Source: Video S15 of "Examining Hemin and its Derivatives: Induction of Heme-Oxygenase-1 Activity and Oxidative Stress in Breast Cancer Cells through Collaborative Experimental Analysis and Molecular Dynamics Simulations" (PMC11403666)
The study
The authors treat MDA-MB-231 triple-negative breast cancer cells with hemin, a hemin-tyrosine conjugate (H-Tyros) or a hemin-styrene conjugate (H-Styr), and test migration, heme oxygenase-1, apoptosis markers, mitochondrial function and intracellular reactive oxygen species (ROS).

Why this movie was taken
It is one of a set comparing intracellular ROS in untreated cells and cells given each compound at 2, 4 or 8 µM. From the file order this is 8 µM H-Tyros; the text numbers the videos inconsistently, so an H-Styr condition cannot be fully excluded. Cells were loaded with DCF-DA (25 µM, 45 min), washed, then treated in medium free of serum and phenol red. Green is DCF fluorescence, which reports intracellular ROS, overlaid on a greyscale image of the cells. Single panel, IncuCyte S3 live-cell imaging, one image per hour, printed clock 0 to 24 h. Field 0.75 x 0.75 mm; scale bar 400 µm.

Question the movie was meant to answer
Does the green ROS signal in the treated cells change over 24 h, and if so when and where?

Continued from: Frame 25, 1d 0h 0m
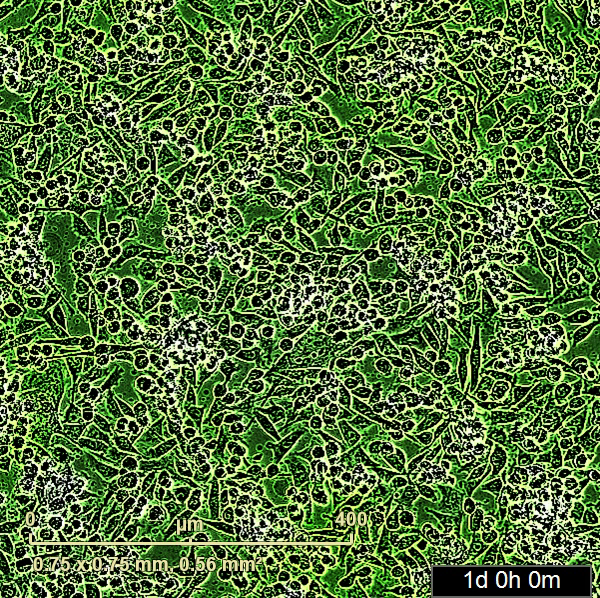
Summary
MDA-MB-231 cells balance oxidant production against antioxidant defences while adhesion and actomyosin contractility remodel their crowded sheet. Hemin compounds could push this balance either way, through redox-active iron or through heme oxygenase-1 induction. At 0 h the cells are mostly compact and carry weak DCF signal, apart from two bright patches. By 1 h signal rises about 2.3-fold across the sheet, including cell-free gaps, and those patches dim. It gains about 15% more by 4 h, then fluctuates locally and drifts slightly, ending about a quarter above its 1 h level.

The cells re-spread into spindles and polygons by 4 h. From 6 h, rounded cells cluster and gaps repeatedly open and close. Clusters loosen around 10-12 h, gaps widen from 15 to 19 h, partly refill by 21 h, and a large left-hand gap opens at 22 h and is re-bridged by 23 h. At 24 h dense clumps sit among spindle cells. Motility persists without visible death, so any stress appears sublethal, and clumping does not visibly track oxidation.

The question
Yes, the DCF signal changes, mainly early: it rises nearly everywhere between 0 and 1 h, more slowly to 4 h, and stays well above its starting level to 24 h. Later changes are modest and mostly local: fading on the right at 6 h, a lower-right patch peaking at 9 h, a raised band from the upper centre to right of centre from 11 to 17 h, a lower-left patch at 16 h that returns at 20-23 h, and patches upper right of centre (19-22 h), lower right (22-23 h) and lower centre (23 h). No late sheet-wide surge appears.

The movie answers partly. A first-hour jump of similar size occurs in four of five companion wells examined, including two that file order suggests are controls, and a smaller one in the 8 µM H-Styr well. It is therefore mostly probe conversion, focus and background rather than this compound. The later drift here (about 20% from 1 h to the last hours) exceeds that of the likely controls (about 5%), but is far smaller than with 8 µM H-Styr, where signal nearly doubles. A mild treatment effect on oxidation is thus possible, not shown: these are single fields, the controls' labels are inferred, gaps brighten as much as cells, and DCF leaks (about half within 20 minutes in hepatocytes, PMC8147027).

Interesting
Rounded cells form dense clumps, clearest from 19 to 24 h, without matching DCF rises; signal around clumps reads lower than elsewhere, partly because their dense texture masks it. Cell-cell adhesion may be outcompeting substrate adhesion, perhaps because of serum-free medium or crowding. Similar clumps form in companion wells, including the likely controls, so treatment need not be the cause. Labelled serum-free controls with integrin, viability and mitosis markers would test it.

Very flat, granular cells persist among small neighbours, and DCF rises over those at the lower left at 16 h and again at 20-23 h, dipping at 22 h. They may be polyploid giant cells, which MDA-MB-231 cultures can form under stress (PMC11354328), with distinct redox activity. Ploidy is weakly supported and recurrence moderately, since cell replacement or background could contribute. DNA content, membrane labelling and a ratiometric ROS sensor would help.

Gaps show smooth, concave edges, and cells re-bridge the left one within an hour of its merging at 22 h. Contractile tension with reversible adhesion is plausible, with moderate confidence. Minute-scale imaging with F-actin and paxillin reporters, plus myosin inhibition, would test it.

